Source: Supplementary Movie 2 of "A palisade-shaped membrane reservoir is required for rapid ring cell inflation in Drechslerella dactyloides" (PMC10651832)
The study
The authors work on the carnivorous fungus Drechslerella dactyloides, which catches nematodes with constricting rings, small traps that grow from its hyphae and consist of ring cells and stalk cells. The ring cells can inflate very quickly to hold a passing worm. The authors ask how the cells and their membranes are prepared for this, using light and electron microscopy, inhibitors and gene deletions.

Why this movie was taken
It belongs to the basic description of how a trap develops, before any treatment or mutant is considered. It is a single-panel transmitted-light time-lapse of living hyphae, with no fluorescent marker, so the faint colours at cell edges report nothing. The strain is presumably wild type (strain 29), though this is not stated for the movie. How trap formation was induced here is not stated either; the study uses nematodes or dilute horse serum. Labels printed in some frames: R1, R2, R3 for ring cells and S1, S2 for stalk cells. No clock or scale bar is visible in the frames checked, and the frame interval is not given.

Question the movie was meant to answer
How does a constricting ring develop from a hypha, and how do its cells come to be arranged?

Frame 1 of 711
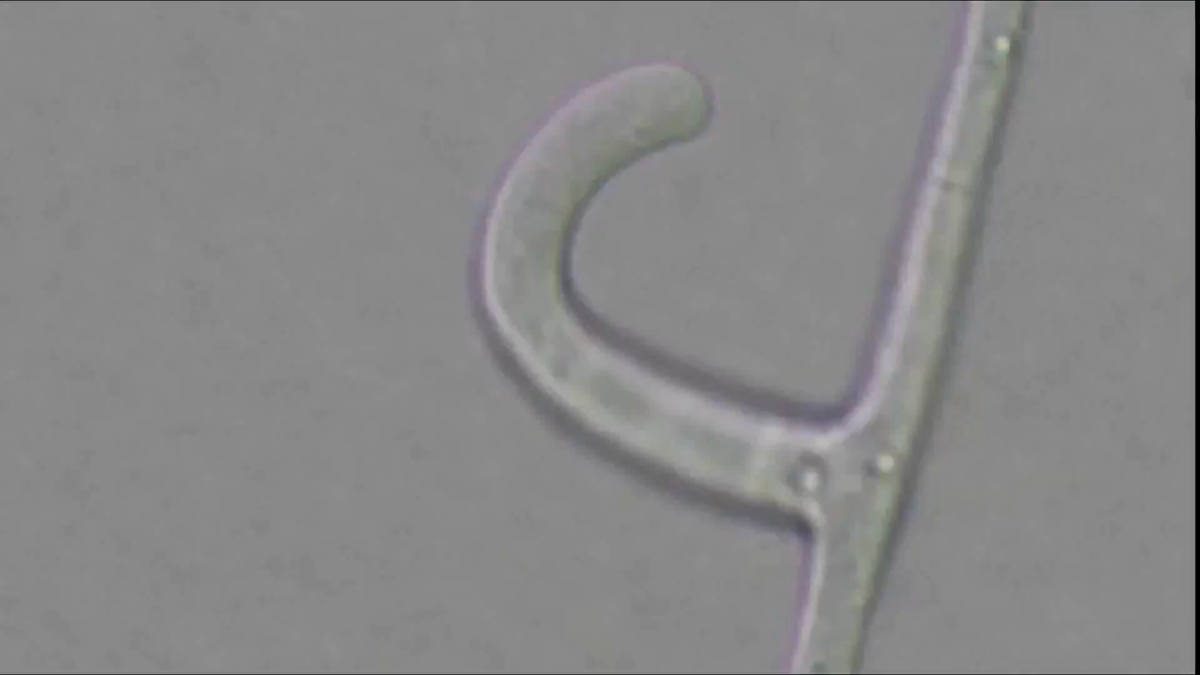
A vegetative hypha of Drechslerella dactyloides is building a trap, and the branch is caught partway through closing into a ring. In the finished organ, known from other work, three curved ring cells sit on a short stalk. When a nematode touches the inner face, the ring cells swell inward in a fraction of a second and clamp it, so wall and membrane must be prepared beforehand. This movie follows the earlier construction, asking how one branch bends into a loop and is divided into ring and stalk cells.

Fungal hyphae generally extend at the apex, where vesicles deliver wall and membrane and turgor stretches the new wall. Here the branch has left its parent nearly at right angles, then curved through a hook so that its blunt, rounded tip points back toward the parent hypha. Such bending probably requires more wall expansion on the outer flank than on the inner. The tip is still free, and no clear septum divides the arc, so ring cells are not yet distinguishable. A faint band near the branch base could be an early septum, but is uncertain; a septum does cross the parent hypha beyond the junction. The round body at the base may be a vacuole or lipid droplet.

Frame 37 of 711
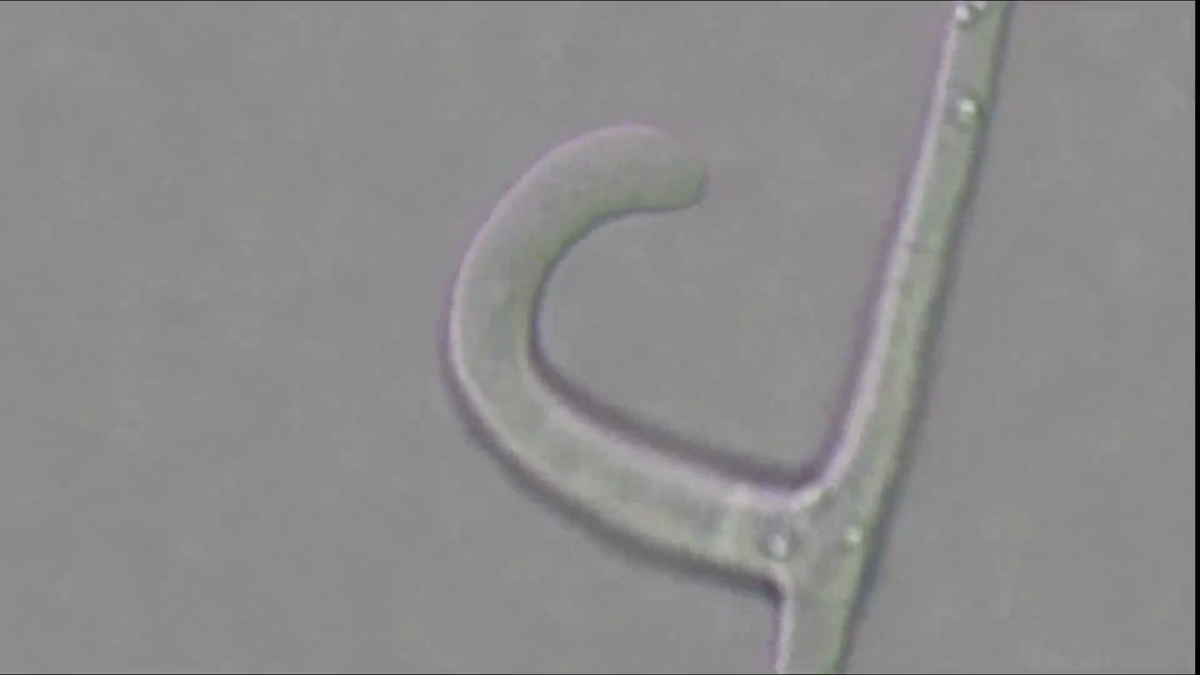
The trap branch is still elongating at its apex and bending onward, so the ring is closing by slow tip growth. Relative to the junction, which drifts with the whole hypha, the rounded tip has advanced by roughly a third of a branch width toward the parent hypha. The already-formed part of the arc keeps its shape and width, which fits new wall being added mainly near the tip while older wall has stiffened.

The contents differ along the branch. The distal arc looks fine-grained and even, probably cytoplasm supplying the apex. The basal stretch holds paler-edged, elongated patches that change from separate blocks to a longer strip, then blur; these are probably vacuoles changing shape, though a focus shift could contribute.

The band near the base stays at the same distance from the neighbouring round body throughout, making an early septum more likely, though still unproven. No septum is evident within the arc.

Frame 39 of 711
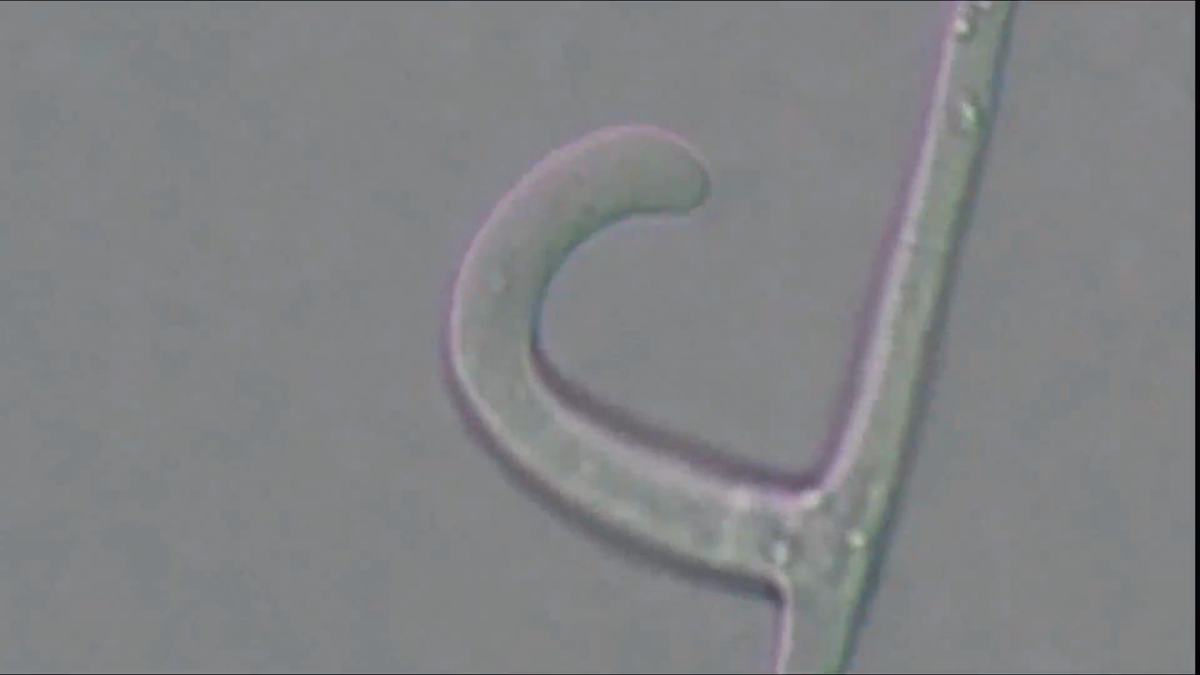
The trap branch has not measurably grown over these two frames. Its tip keeps the same distance from the junction once the drift of the whole hypha is allowed for, so extension is slow on this scale and the loop is still open. The apex looks crisper mainly because the focus has shifted. Its smooth, rounded dome fits a tip still able to grow, although these frames alone cannot show growth.

The band at the branch base keeps its position beside the round body through this focus change, and a small bright spot marks where it meets the inner wall. Both fit a young cross-wall anchored to the side wall, which would separate the trap from its parent hypha, but a vacuole boundary could look similar. The arc beyond it remains undivided as far as can be seen, so elongation and bending appear to be running ahead of the partitioning into ring cells.

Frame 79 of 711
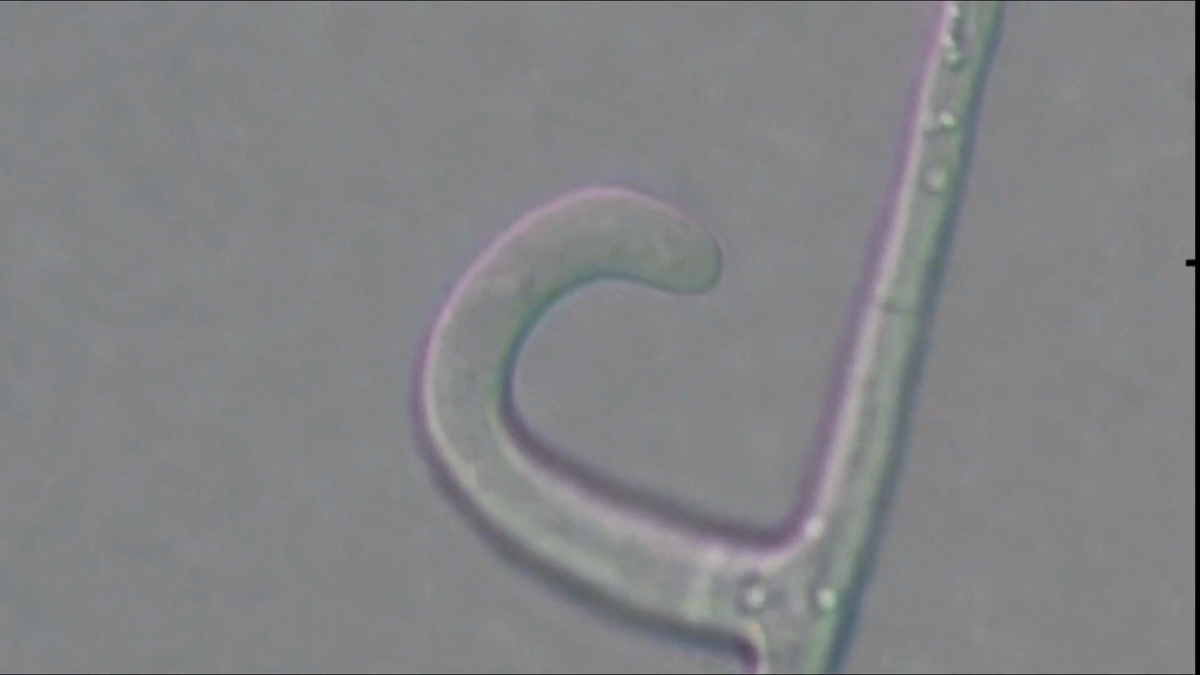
The trap branch keeps extending at its apex and is now turning inward, so that the tip is heading less toward the parent hypha and more toward its own base. Measured from the junction, the tip has gained a little over half a branch width, gradually and without an obvious burst, while the outer bend of the arc holds its position and width. Growth and curvature are therefore being added together at the distal end. The apex probably expands slightly faster on its outer flank, through uneven vesicle delivery or wall loosening, although neither can be seen here. In constricting rings generally, the tip closes the loop by meeting and joining the stalk region, and this new heading fits that outcome.

The pale band at the base remains beside the same round body, which keeps an early septum plausible. The arc itself still shows no cross-wall, so shaping continues ahead of any visible division into ring cells.

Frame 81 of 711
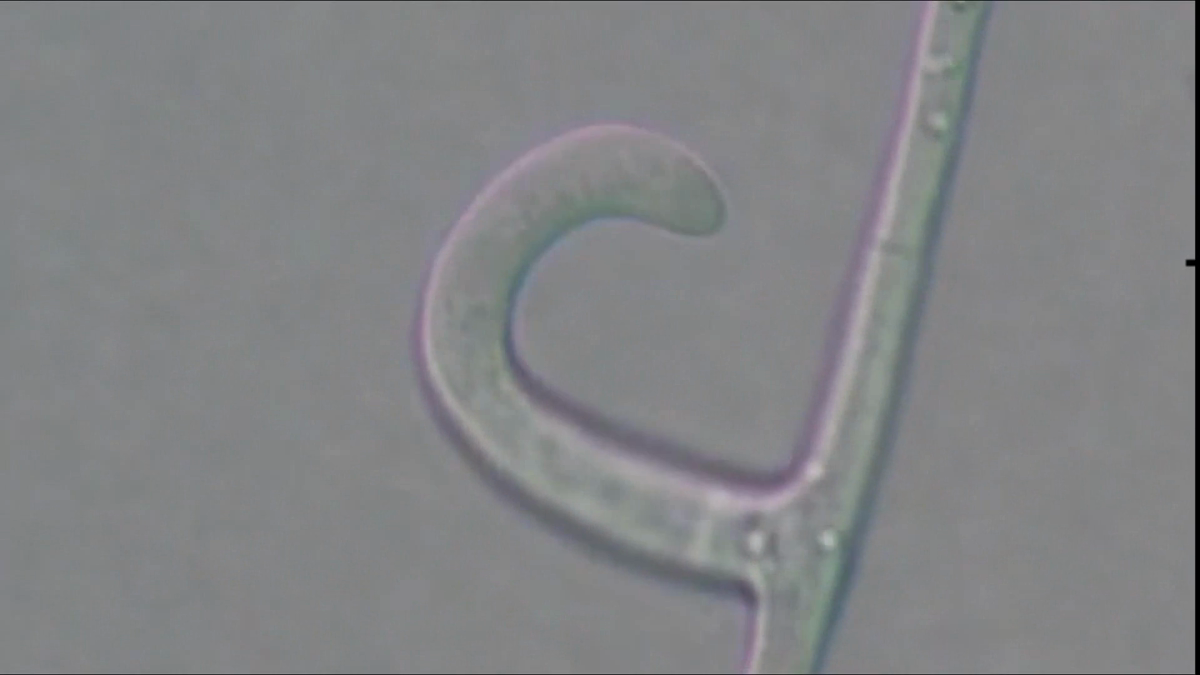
The trap branch has hardly lengthened over this brief step. The whole hypha shifts together, including the septum and the granules in the parent, so the jump is movement of the specimen or field rather than growth. Relative to the junction, the tip lies almost where it was. Its outline differs slightly: the previously blunt front now slopes down from the outer flank to a rounder inner point. This would fit more wall being added on the outer side as the apex turns toward its base, but a focus change could also reshape an edge this much.

Small dark specks are now clearer along the middle and basal arc, while the distal cytoplasm looks finely mottled. These are probably organelles or small vacuoles brought into better focus, not a new population. The pale basal band still spans much of the branch beside the round body, consistent with a young septum. The arc shows no cross-wall, and the ring remains open.

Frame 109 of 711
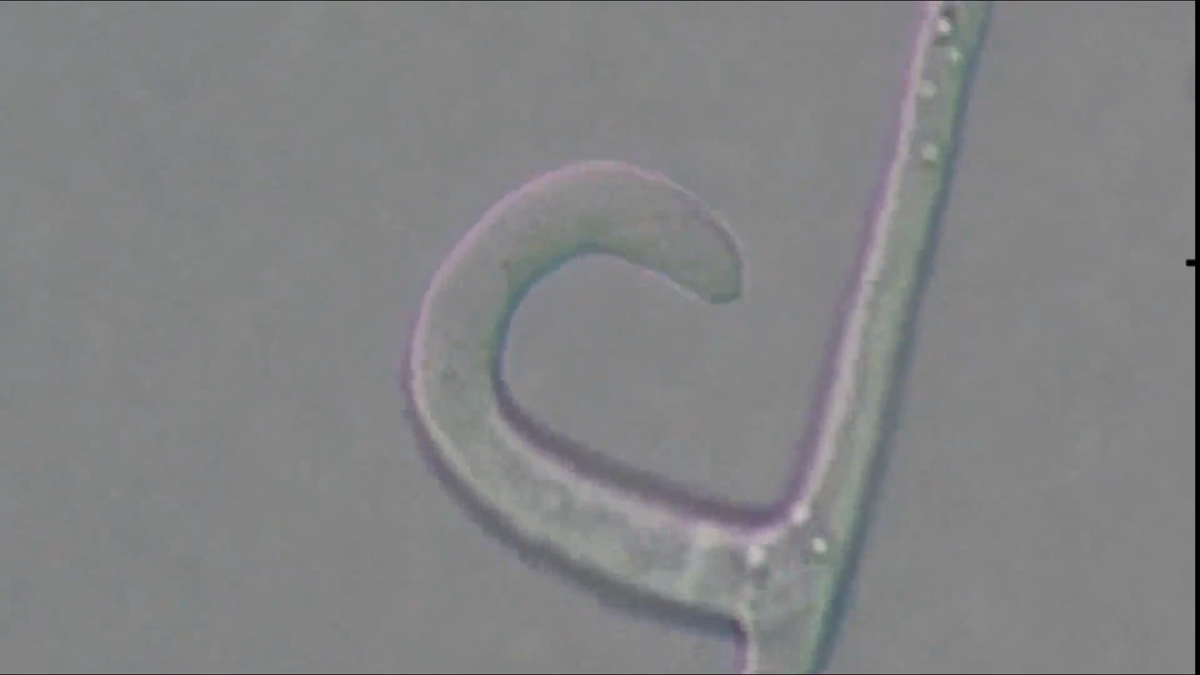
The trap branch is extending at its apex again and steering the ring toward closure. Relative to the junction, the tip gains about half a branch width in small steps, while the crown and outer bend of the arc stay fixed, so the curve is being built at the growing end rather than by bending older wall. The apex now points more toward its own base, and its outer flank has lengthened more than its inner one, leaving a tapered, oblique end. Because this slope persists as the tip advances, the reshaping suspected earlier was probably real asymmetric growth, not just focus. Vesicle delivery or wall loosening biased to the outer side could produce it.

At the base, the round body shifts slightly toward the inner corner while the pale band holds its place, as expected of a wall-anchored septum beside a movable organelle. No cross-wall shows in the arc, but the parent's septum also fades here with focus, so a thin one could be missed.

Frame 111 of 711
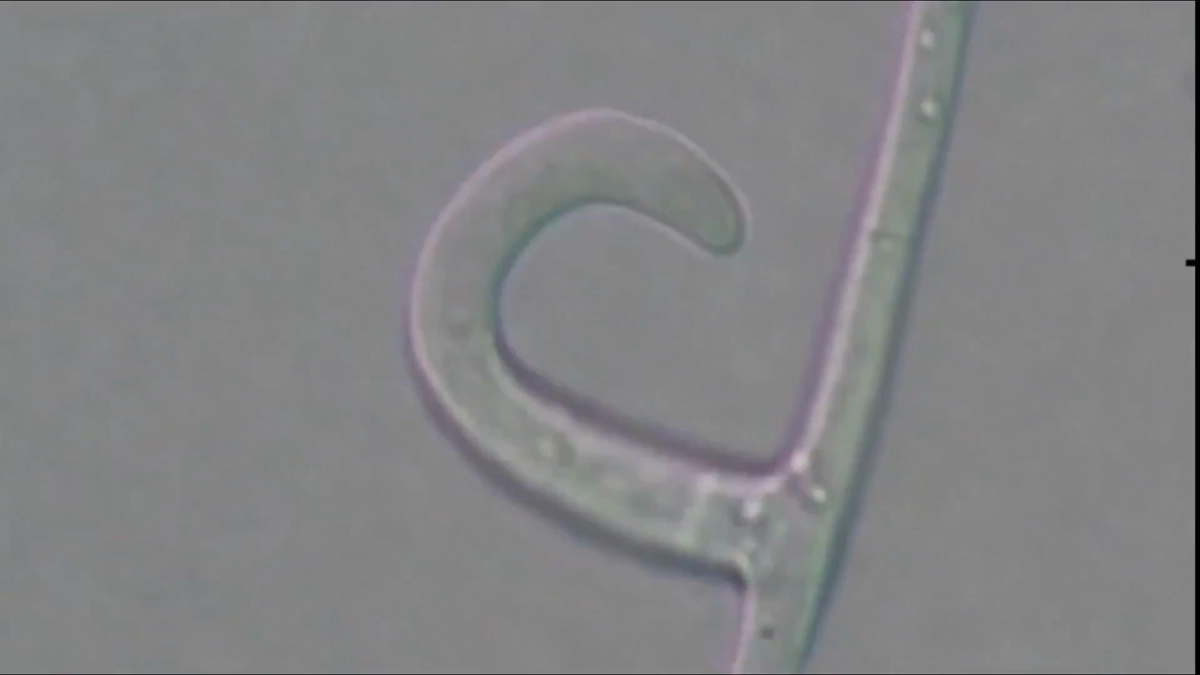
The trap branch has barely grown over this short step. The whole hypha has shifted together, and measured from the junction the tip has gained less than a tenth of a branch width, so apical growth is still slow and the ring remains open. The end now looks rounder and less flattened. This comes with a focus change, so it does not show that growth has evened out around the apex.

The sharper focus makes the partitioning easier to judge. The parent's septum is visible again, yet no comparable wall crosses the arc, which strengthens the case that it is still one undivided compartment. At the base, the pale band now runs more distinctly across most of the branch, at an unchanged distance from the round body, as a young septum would. Small rounded bodies stand out in the basal and middle arc, probably vacuoles or lipid droplets that have come into focus or moved within the cytoplasm.

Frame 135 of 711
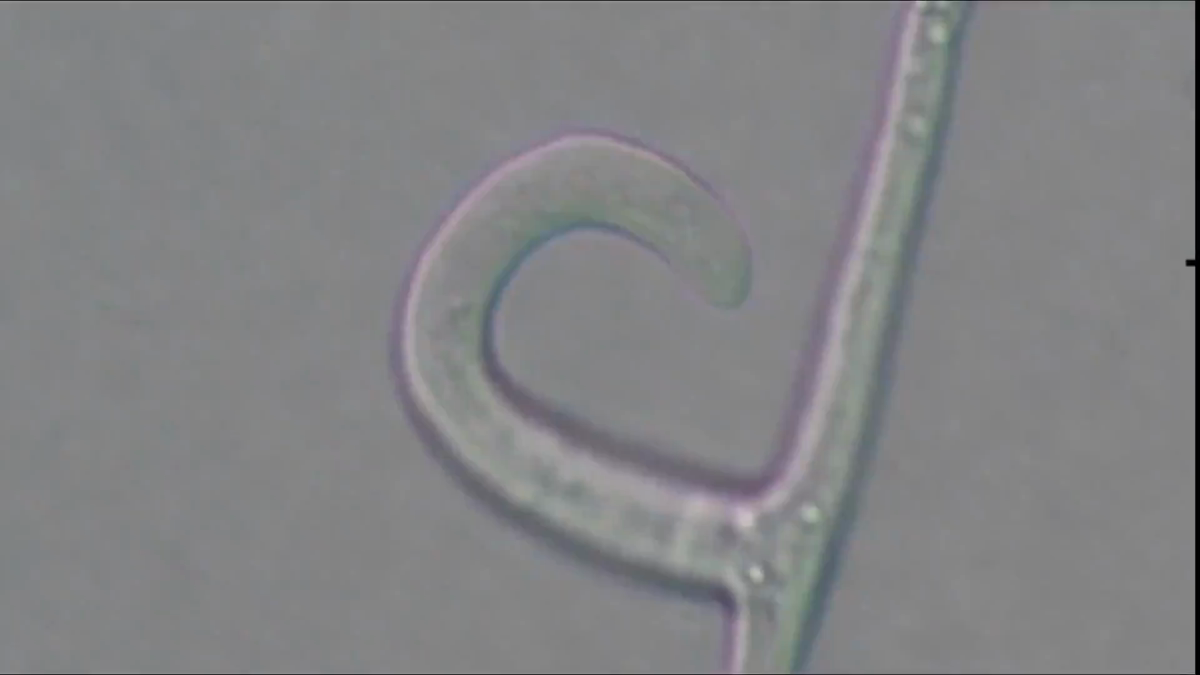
The trap branch has resumed apical extension and keeps narrowing the gap toward its own base. Measured from the junction, the tip gains about a third of a branch width in small steps, while the crown and outer bend hold their place, so closure still depends on new wall at the apex. The last stretch of outer flank now runs almost straight toward the basal arm, which fits continued growth bias to that side. Roughly two branch widths remain before contact. The blurred inner edge near the tip is defocus, not thinning of the wall.

In the parent hypha, one granule moves into the junction, shifting nearly a branch width while its neighbour stays put. This suggests intracellular movement, perhaps by motors or cytoplasmic flow, but it does not show delivery into the trap.

The pale basal band remains beside the round body, as a septum would. The arc still shows no cross-wall.

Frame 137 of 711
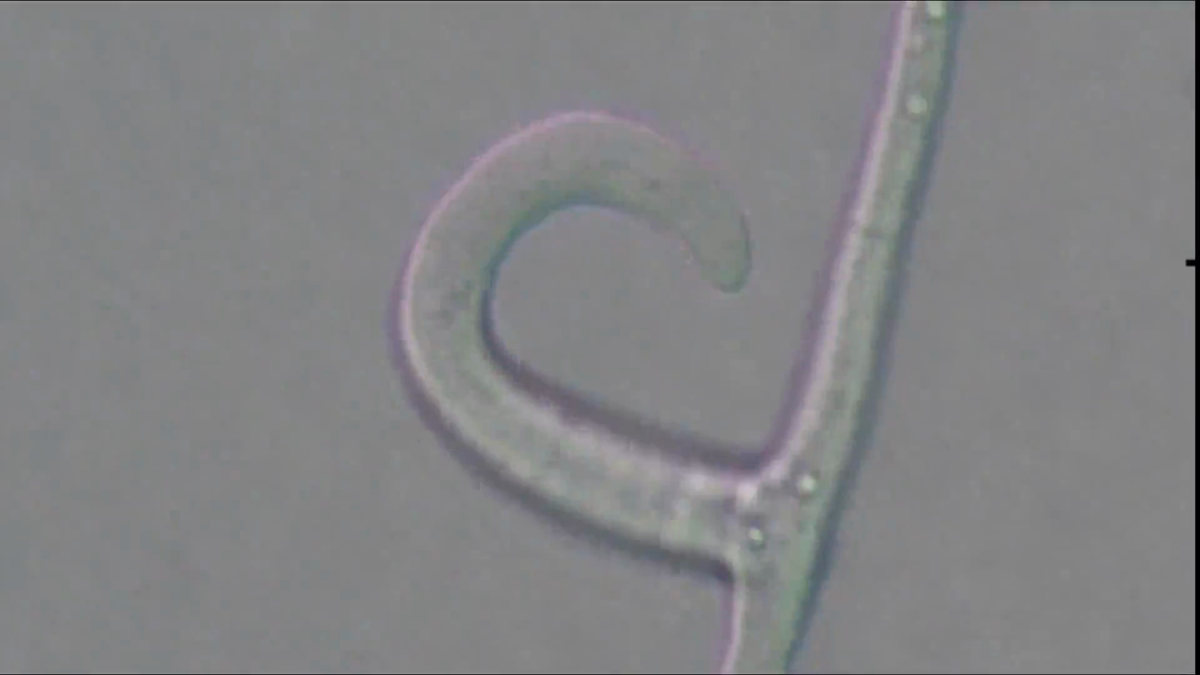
The trap branch shows no clear growth over this brief step. The tip and the crown of the arc shift together with the hypha, and the gap between tip and basal arm changes by less than a tenth of a branch width, so the ring remains open and apical extension is still slow. The tip's inner edge is clearer now, and its tapered, outward-biased shape persists, which fits asymmetric growth rather than defocus.

At the junction, the round body has shifted by up to about its own diameter away from the basal corner of the wall. This suggests a loosely held organelle, perhaps a lipid droplet or small vacuole, carried in the cytoplasm.

The pale basal band has become patchier, even though the parent's septum is faintly visible again. That slightly weakens the case for a septum at the base, where vacuoles could give the same look, although the two structures may lie at different depths. The arc still shows no cross-wall.

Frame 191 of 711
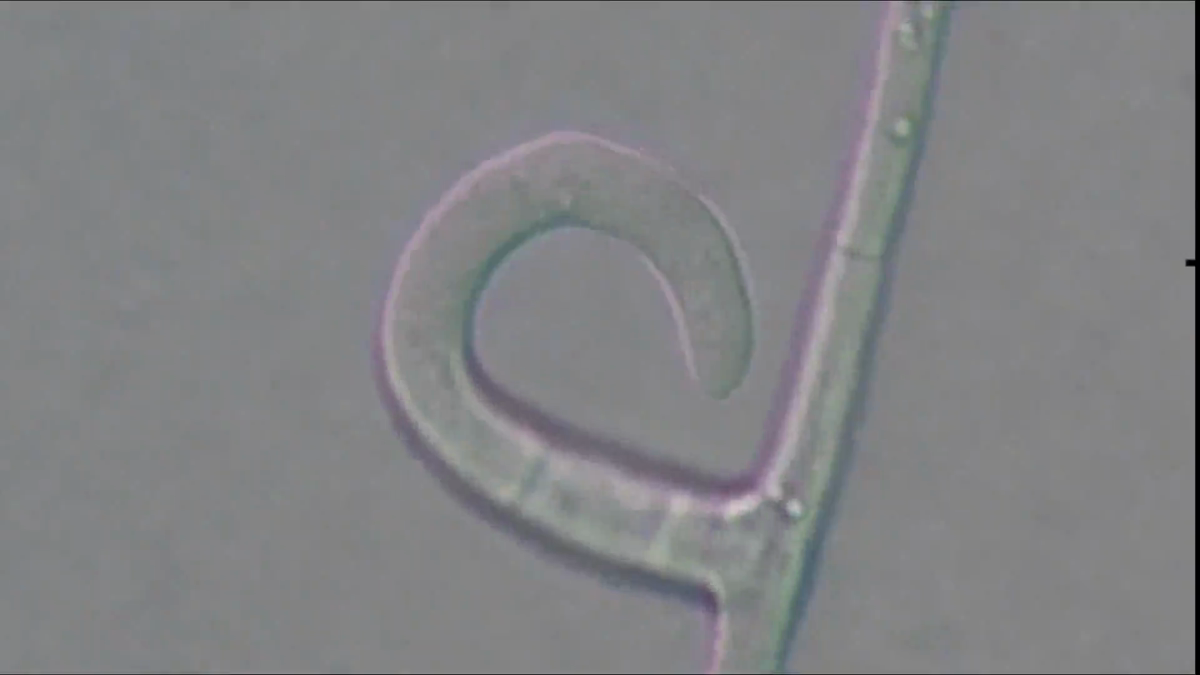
The trap branch has begun dividing into cells while its apex is still growing. A thin cross-wall now spans the basal arm, distal to the earlier band. It emerges early in the interval, around frame 150, and stays at one position, even when focus returns to roughly that of the previous frame, so a new septum is likelier than a focus effect. In filamentous fungi generally, an actomyosin ring guides membrane ingrowth and chitin-rich wall deposition, often after mitosis; neither is visible here.

The basal band has sharpened into a line that holds its place after the neighbouring round body moves away. This reverses my recent doubt and strongly supports a septum. The two walls enclose a compartment about one and three-quarter branch widths long, probably a future stalk cell. The arc beyond still looks undivided.

Meanwhile the tip steadily gains most of a branch width, curving inward, and less than one width now separates it from the basal arm.

